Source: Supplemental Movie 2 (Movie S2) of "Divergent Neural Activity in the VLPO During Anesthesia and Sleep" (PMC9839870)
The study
The authors record calcium signals from neurons in the vLPO, a mouse brain region involved in starting sleep, under four anesthetics or sedatives and during the natural sleep-wake cycle, and compare the two.

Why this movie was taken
It is an example of single-cell micro-endoscopic imaging. GABAergic vLPO neurons of a VGAT-IRES-Cre mouse express the calcium indicator GCaMP6s (brighter when calcium rises), imaged in a head-fixed mouse with an epifluorescence microscope through an implanted 0.5 mm GRIN lens, acquired at 5 Hz. The drug is dexmedetomidine (DEX; injected i.p. at 100–150 µg/kg in the study). Three panels show the same field: raw data (left, grey), after motion correction (middle, grey), and denoised signal (right, false colour on blue). The printed clock runs from 1.25 to 1248.75 s, played at 30x; a label gives anesthesia start at 625 s. No scale bar.

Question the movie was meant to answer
Does the calcium activity of individual vLPO GABAergic neurons differ before and after DEX, and if so, how does each cell behave?

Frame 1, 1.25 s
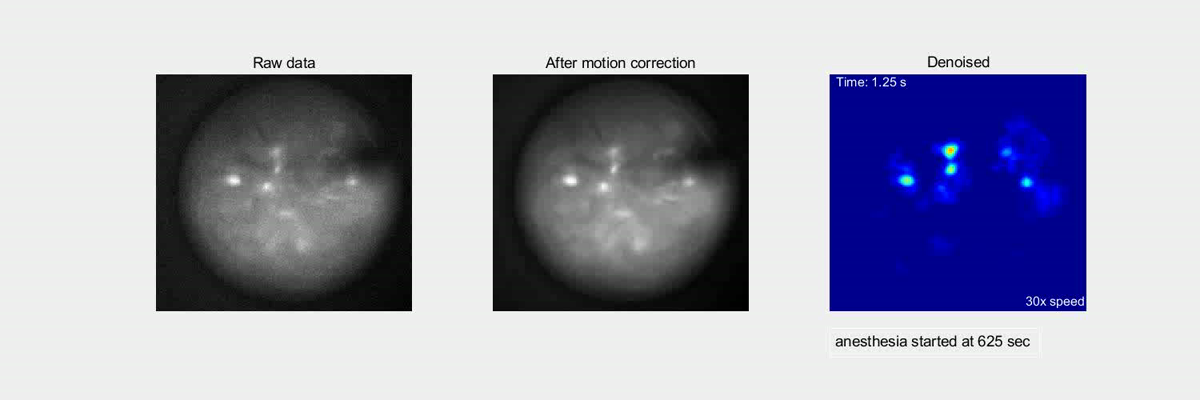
The cells here are inhibitory neurons of the vLPO, a mixed GABAergic population. In other work, many of its sleep-active members inhibit arousal centres such as the histaminergic tuberomammillary nucleus and the noradrenergic locus coeruleus, which inhibit them in return; other vLPO GABAergic cells fire most in wake. Spiking opens voltage-gated calcium channels, and GCaMP6s reports the calcium rise, smoothing bursts over a second or more. DEX activates α2-adrenergic receptors. By quieting the locus coeruleus it could release sleep-active cells from noradrenergic inhibition, yet α2 receptors on vLPO neurons could silence them directly, so individual cells may respond in opposite directions.

At 1.25 s the network is drug-free, more than ten minutes before DEX, and a few neurons already carry calcium signal: in the denoised panel, an adjacent central pair and one cell on either side stand out, with weaker signal around them. Baseline activity is therefore uneven between cells. A soma just below the pair, and several blurred ones farther down, are bright in the raw image but nearly absent after denoising, so their brightness probably reflects resting fluorescence or out-of-focus tissue rather than current firing. Whether the mouse is awake or drowsy cannot be told from this frame.

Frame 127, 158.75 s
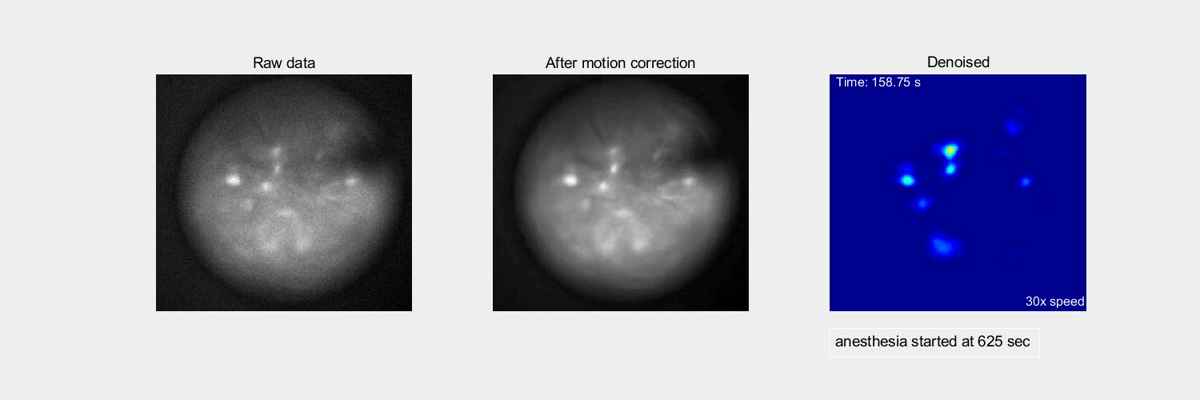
The neurons of this drug-free network fire in separate episodes, each on its own schedule, with one of them far busier than the rest. The lower of the two adjacent central cells carries the strongest calcium signal in most steady samples, for example near 26 and 131 s. Its upper partner leads briefly near 81 and 106 s and again now, when both are active. The cell to their left was nearly silent near 26 and 81 s, then active from about 106 s, and a small soma beside it has become detectable, faintly in the raw image too. Such independence suggests that each cell's inputs and excitability matter more here than one shared drive.

Near 49 s, the somata all shifted by about one soma width and signal smeared across the whole field. The tissue was back in place within a few seconds while diffuse signal lingered to about 54 s. Similar shifts came near 16 and 94 s. Brain movement explains these better than population bursts, and the mouse was probably awake and moving then.

One blurred soma that I attributed to resting fluorescence now carries clear denoised signal, so it is probably active intermittently. Any DEX effect must exceed this baseline fluctuation.

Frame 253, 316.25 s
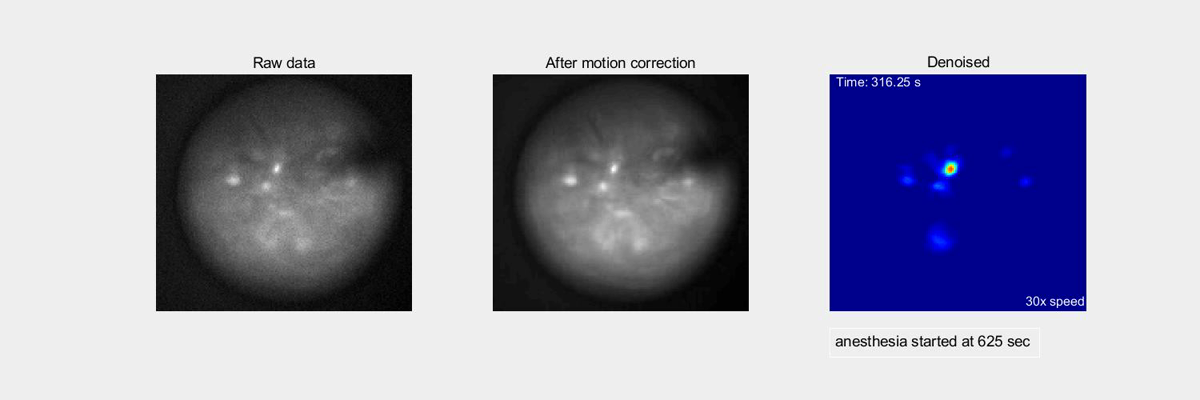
The lower central cell remains the most active neuron of this drug-free network, firing in brief bursts separated by gaps of only a few seconds. It leads most steady samples of this interval and dominates now, while its upper partner, bright at 158.75 s, has nearly disappeared, in the raw image too. Its calcium signal falls close to zero near 211, 236 and 264 s, but strong bursts come in between, near 214–221 and 244–251 s. In slices, some vLPO neurons burst rhythmically on their own with periods of roughly 2–20 s (PMC13355658), so intrinsic bursting could contribute here as well as synaptic input. Because both partners were active together near 186 s, strict mutual inhibition is unlikely.

The cell at the far right fires most strongly near 186 s and then in smaller episodes, and the small soma below the left cell is most active near 236–264 s. Diffuse signal near 291 s, just before a small shift of the tissue, again looks more like brain movement than population firing.

The soma just below the pair, which I first put down to resting fluorescence, shows intermittent denoised signal, so it probably fires too. These shifts may partly follow changes in arousal, but no EEG is shown.

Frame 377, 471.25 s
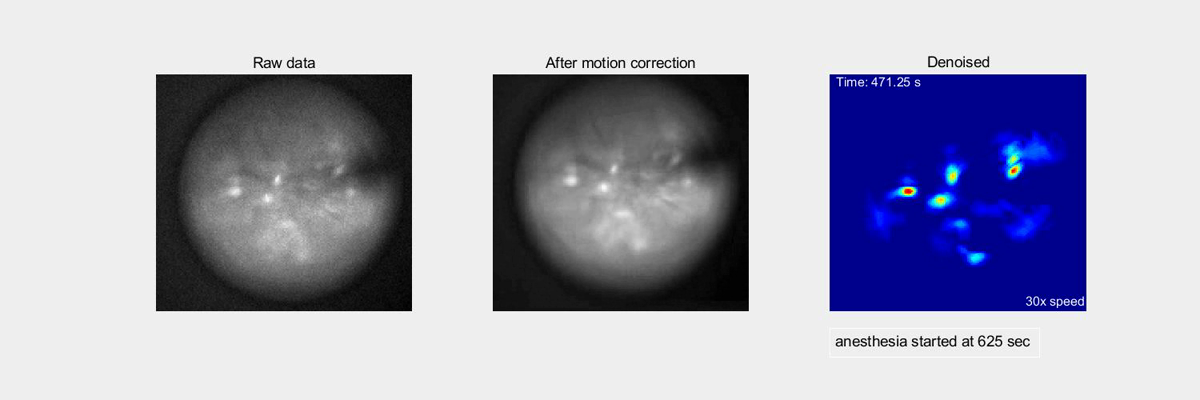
The drug-free neurons kept firing in separate episodes until the brain moved, so the apparent network-wide burst at 471.25 s is probably not synchronous firing. In the raw image the somata have all shifted together by about one soma width, and most denoised hot spots sit beside the motion-corrected cell bodies rather than on them, with diffuse patches between. Residual movement, perhaps with a focus change, explains this better than calcium entering every cell at once. One soma beside the dark region is different: it was dim before and is bright in the raw image now, even allowing for the shift. It may be firing with the movement, or the movement may have brought it into focus.

Before that, the lower central cell led most steady samples, including those near 366, 421 and 446 s, while its upper partner led near 394 s. The far-right cell was active near 366 and 421 s, brightening in the raw image too, and the small soma below the left cell became clearly active near 394 s. Cell-specific inputs or excitability still fit better than one common drive. Any DEX effect must be separated from movement, which sedation would itself reduce.

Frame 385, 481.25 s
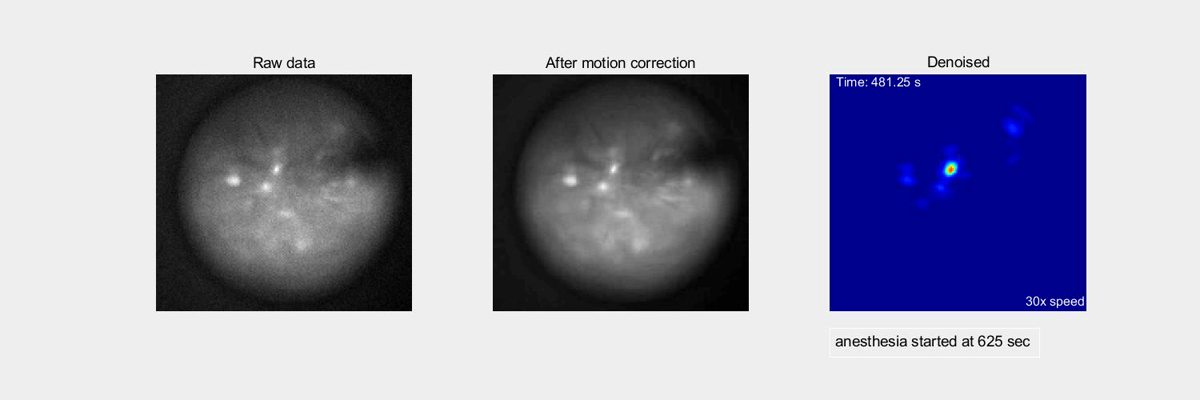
The brain settles back into place and the drug-free neurons return to cell-specific firing, with the lower central cell again bursting. Its calcium signal is moderate at 476.25 s, dips, and dominates by 481.25 s, while its upper partner is weak and the soma just below the pair fades. With the somata back in position, this rise probably reflects renewed spiking in one neuron, and neighbours again diverge despite sharing the same tissue.

The field-wide signal of 471.25 s had gone within 5 s. GCaMP6s could decay in that time, so speed alone does not exclude a real burst. Stronger evidence is that the left cell's soma looks no brighter in the raw image at 471.25 s than now, although its denoised signal was then far higher. That supports displacement over synchronous calcium entry. The soma beside the dark region behaves differently: it is still bright at 473.75 s, with the tissue already back, and fades over the next 5 s. That is the time course of calcium decay, so this cell probably did fire around the movement.

The left cell now carries only weak signal and the far-right cell almost none. All this comes more than two minutes before DEX, so it belongs to baseline variability.

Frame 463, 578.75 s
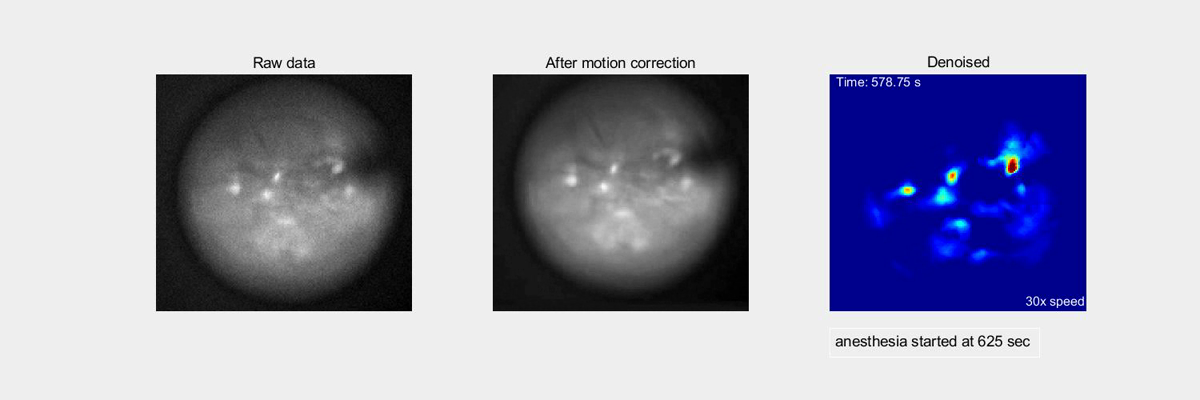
The lower central neuron sustains its activity here more completely than before. It holds the strongest calcium signal in almost every steady sample from 481.25 to 561.25 s, peaking near 496 s and weakening by 571 s. GCaMP6s decays within seconds, so this probably reflects repeated spiking under prolonged drive or raised excitability. The soma just below it stays nearly silent, the left cell only flickers, and the upper central cell is moderately active, most clearly from about 496 to 531 s. Independent firing still fits.

At 576.25 s, before the tissue shifts, a soma at the end of the curved structure beside the dark region begins to brighten, in the raw image too. It is the cell that brightened around the 471 s movement, so it may be driven by movement or arousal.

At 578.75 s signal appears across the field, mostly because the brain moves: raw somata have shifted together, and most denoised hot spots lie beside the motion-corrected cell bodies. The soma beside the dark region is brighter still; calcium had already begun to rise there, though focus may now add to it. The mouse was probably still moving less than a minute before DEX.

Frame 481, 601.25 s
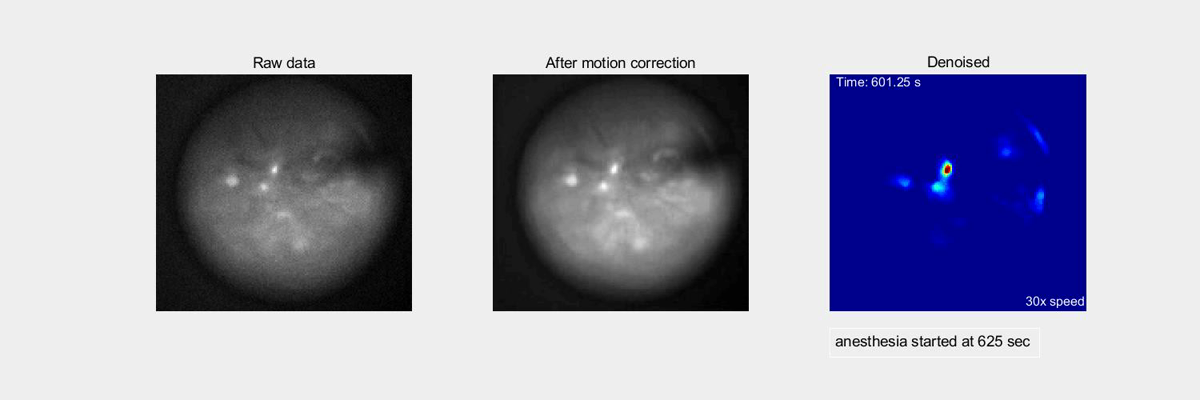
The drug-free network settles from broad apparent activity back to one dominant neuron, with the lower central cell again carrying the strongest calcium signal. The diffuse signal is strong near 581 s, falls by 586 s and returns near 591 s as the somata shift again, by up to nearly two soma widths. This stop-and-start pattern fits repeated body movement in a mouse that is probably awake, or handling before the injection, better than population bursts. The soma beside the dark region stays bright through these movements and fades by about 596 s.

From about 594 to 601 s, with the somata steadier, the lower central cell stays bright, probably through renewed spiking. The soma just below it is more active than at any earlier time, then starts to weaken, so these two neighbours can fire together. The upper central cell is nearly silent throughout, and the left cell also fades.

The far-right cell and the curved structure beside the dark region dim in the raw image too; falling calcium or a focus change could explain this. The signals at the rim are probably edge effects. All of this precedes DEX, so it is still baseline.

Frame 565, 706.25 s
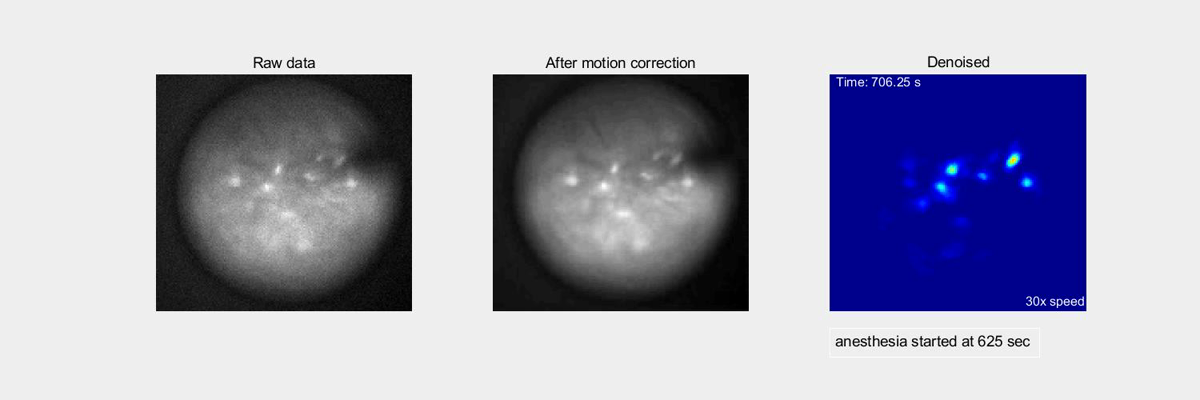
Within about 80 s of DEX, the set of active neurons changes: the upper central cell drops out while cells that had been silent switch on. The upper cell first flares, from about 626 s to a peak near 639 s, then fades after 651 s and is nearly silent by 671 s, in the raw image too. As it fades, a cell between the pair and the dark region becomes active near 654 s, the soma beside the dark region bursts from 661 s and leads at 671 s, and a second in-between cell appears near 666 s. The soma beside the dark region pauses near 689 s and returns by 706 s, when the far-right cell below it also reappears.

The lower central cell keeps bursting, and the soma just below it is unusually active, so DEX has not simply silenced these neurons. Reduced noradrenergic inhibition could recruit some cells while others lose noradrenergic excitation or are inhibited directly. Injection arousal could also contribute: in another mouse study, sleep-like EEG began about 15 min after intraperitoneal DEX (PMC12541345).

The left cell's resting brightness also starts to fall. A slow focus change could therefore hide some cells and reveal others, although the new cells flash on and off separately.

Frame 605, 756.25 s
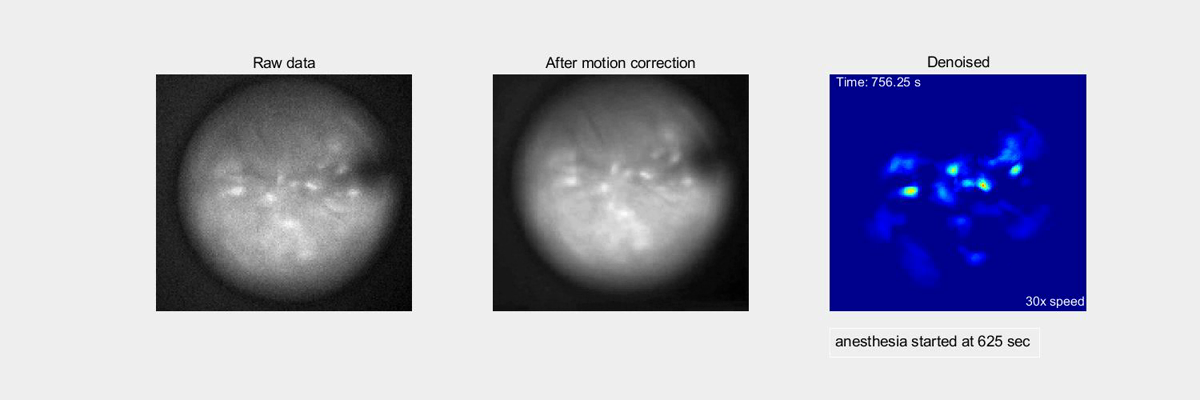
Two minutes after DEX, the neurons still fire in episodes, and the newly active cells do not stay on steadily. By 716.25 s activity contracts to the lower central cell, with the soma just below it weaker; the upper central cell remains silent. A cell between them and the dark region then leads at 721.25 s, and the left cell flares near 729–731 s. The lower central cell and the cell beside the dark region rise together to the strongest calcium signals of the interval at 741.25–746.25 s, brightening in the raw image too. This follows a brief shift of the tissue at 736 s, so a moment of arousal could have excited both, although two cells that burst this often will sometimes coincide by chance.

The cell beside the dark region had faded between 716 and 731 s, so it probably bursts repeatedly rather than staying tonically active.

At 756.25 s the raw somata shift together, and several denoised hot spots fall beside the corrected cell bodies, so the broad signal is again probably movement. The mouse is probably not yet fully immobile, and an arousal effect of the injection remains possible alongside DEX.

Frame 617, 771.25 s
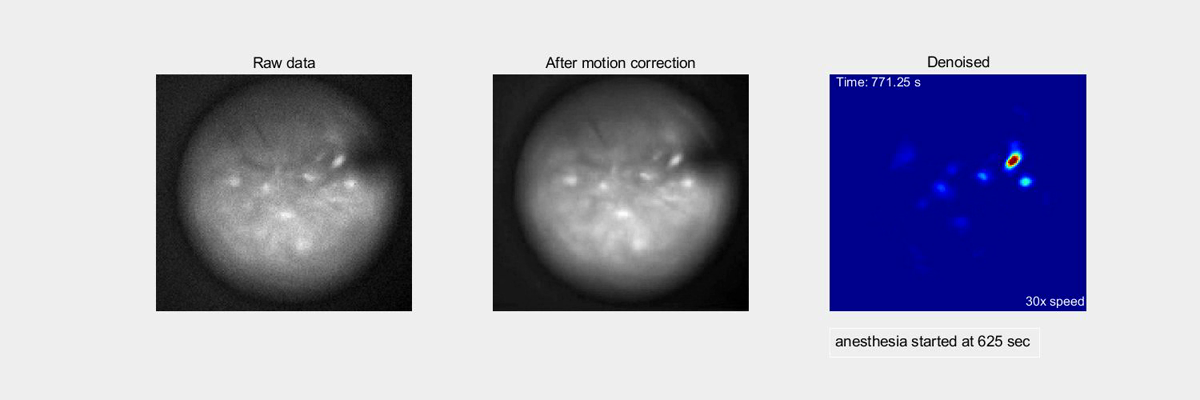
About two and a half minutes after DEX, activity narrows to the cell beside the dark region, which takes over from the lower central cell. It has the strongest calcium signal at 758.75–763.75 s and again at 768.75–771.25 s, and its soma is bright in the raw image too. GCaMP6s would fade noticeably over this time without new calcium entry, so the cell is probably spiking repeatedly. The dip and smear at 766.25 s come with another field-wide disturbance, so they probably reflect movement rather than a pause in firing.

The lower central cell, which led most of the baseline, winds down smoothly to near silence, with no sign of a new burst, and the soma just below it fades from moderate to weak. The upper central cell is still off. The far-right cell, just below the leading one, reappears only at 771.25 s.

These opposite changes fit cell-specific effects of DEX, such as disinhibition of one neuron and direct α2-mediated suppression of another. The lower cell rarely paused for more than a few seconds at baseline, so its quiet is suggestive, but only persistence would point to the drug. The mouse is probably still moving intermittently.

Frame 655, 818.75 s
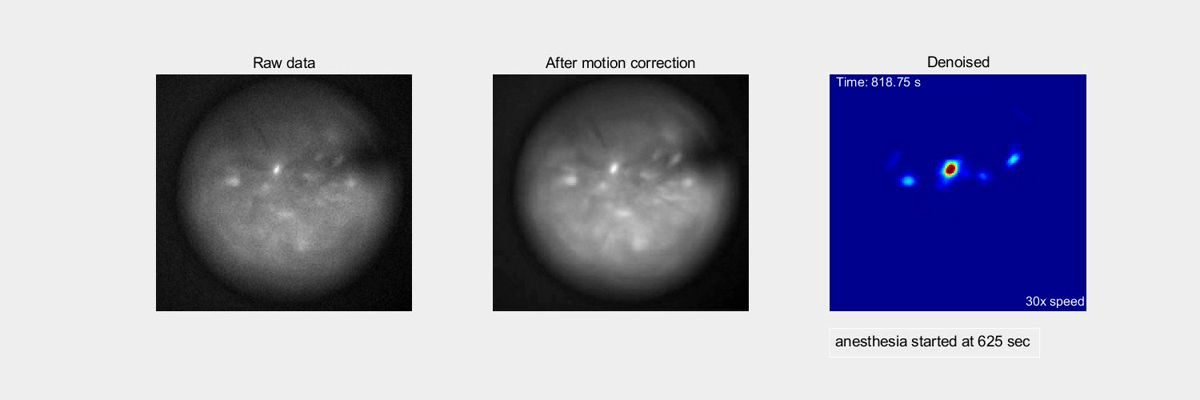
About three minutes after DEX, the lower central neuron fires again as the cell beside the dark region winds down. That cell keeps the strongest calcium signal through 798.75 s in most samples, with fresh rises near 791 and 809 s, and is weaker only from about 811 s. GCaMP6s decays faster than this, so it is probably firing repeated bursts that then become sparser.

The lower central cell is moderately active at 778.75 s and again near 801 s, and nearly silent at 811.25 s. Its signal then climbs steeply by 813.75 s and dominates by 818.75 s, probably through a burst of spikes. Its soma brightens sharply in the raw image while the soma just below stays nearly silent. The left cell becomes weakly active too. The surrounding raw tissue looks darker, perhaps from display rescaling, so it does not show falling calcium elsewhere.

The lower central cell's silence at 771.25 s therefore did not last, which weakens my suggestion of direct α2-mediated suppression there. The upper central cell, by contrast, has stayed silent. Diffuse signal near 801 s may reflect a focus change. The two leading neurons still take turns.

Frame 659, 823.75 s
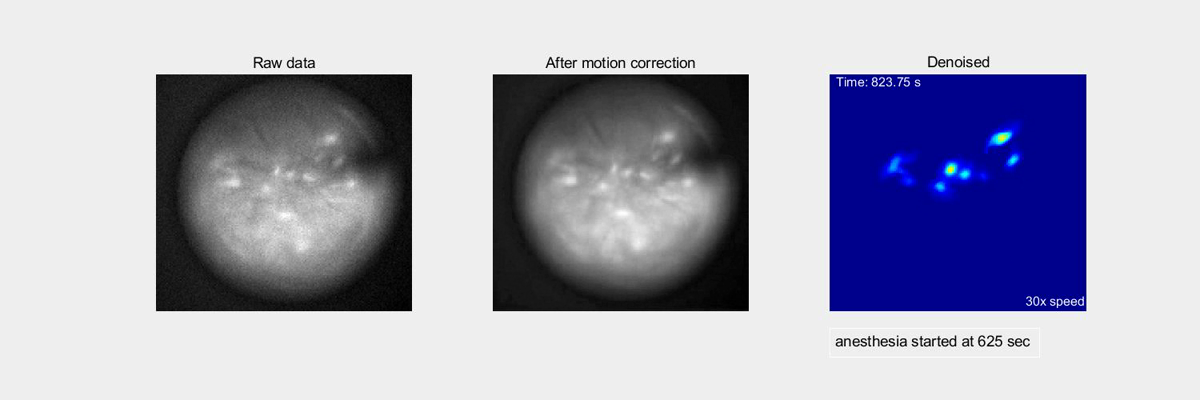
About 200 s after DEX, activity spreads from one neuron to a small group as the lower central cell's burst subsides. That cell's calcium signal still dominates at 821.25 s, then drops to moderate by 823.75 s, consistent with spiking thinning out and GCaMP6s decaying. Over the same 2.5 s, a soma on the upper side of the group beside the dark region goes from almost no denoised signal to the strongest level here and brightens clearly in the raw image. It lies just above the cell that led until about 809 s, which is moderately active at the same time, so two neighbours fire separately there. The soma just below the lower central cell also joins, while another toward the dark region had begun at 821.25 s.

Most raw somata stay nearly in place, so spiking explains these local rises better than gross movement. Signal just above the left cell coincides with a faint raw structure there, so it may be another cell rather than neuropil. The surrounding tissue looks brighter as the brightest soma fades, which supports display rescaling.

Near-coincident recruitment could reflect shared input or disinhibition, but one episode cannot distinguish a DEX effect from residual arousal.

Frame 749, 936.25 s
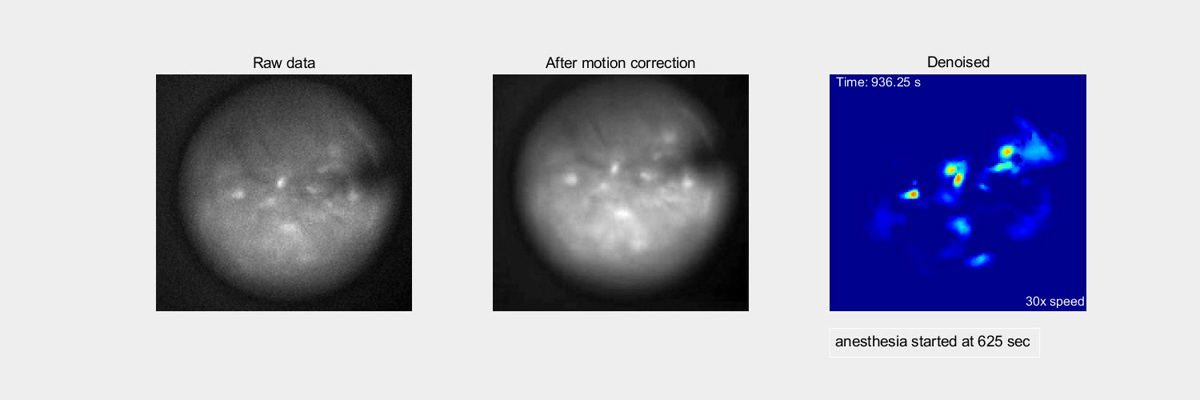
About four to five minutes after DEX, activity alternates among the lower central neuron and two neighbours beside the dark region. The lower central cell is moderate at 841.25 s and dominates at 861–864 s, then falls to near silence by 871 s. The upper neighbour bursts near 874 s, and the lower neighbour, which led around 771 s, takes over near 879–881 s. The central cell fires again near 889 s. The lower neighbour returns at 896–904 s, when at 898.75 s almost every other cell is quiet; the upper one flares at 906 s, and the lower one leads again from 914 to 921 s. Each is bright in the raw image when it leads, so these are probably separate spike bursts rather than one continuous discharge.

By 916.25 s the lower central cell is active again, with a spot near the left cell, so the quiet was not lasting suppression.

At 936.25 s the brain shifts: the main denoised hot spots match the displaced raw somata rather than the corrected ones, so the widespread signal is mostly movement, although the lower central cell may also be active.

The mouse is probably not fully immobile. Frequent bursting beside the dark region could reflect disinhibition.

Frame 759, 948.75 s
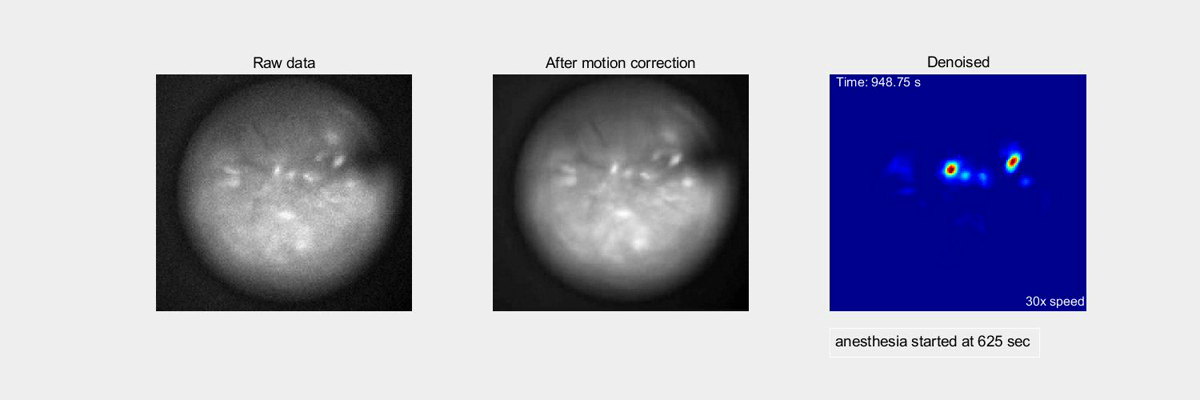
About 320 s after DEX, firing in the vLPO concentrates into two neurons: the lower central cell and the cell beside the dark region that had burst repeatedly around 880–921 s. The widespread signal of 936.25 s collapses within 2.5 s as the somata return to place, supporting displacement rather than a population burst.

The lower central cell's calcium signal is weak at 938.75 s, when a cell between it and the dark region briefly leads, then moderate by 941.25 s and strong from 943.75 s. The cell beside the dark region shows almost no signal through 943.75 s, then jumps to a similar level by 946.25 s, its soma brightening clearly in the raw image while neighbours barely move. Both remain strong at 948.75 s, so each probably fired a burst of spikes. The cells between them are only weakly to moderately active.

These two also rose together near 741–746 s, but both burst so often that occasional overlap needs no shared drive. The burst follows movement, so a brief arousal remains as plausible as a DEX effect, and DEX has still not silenced either cell lastingly.

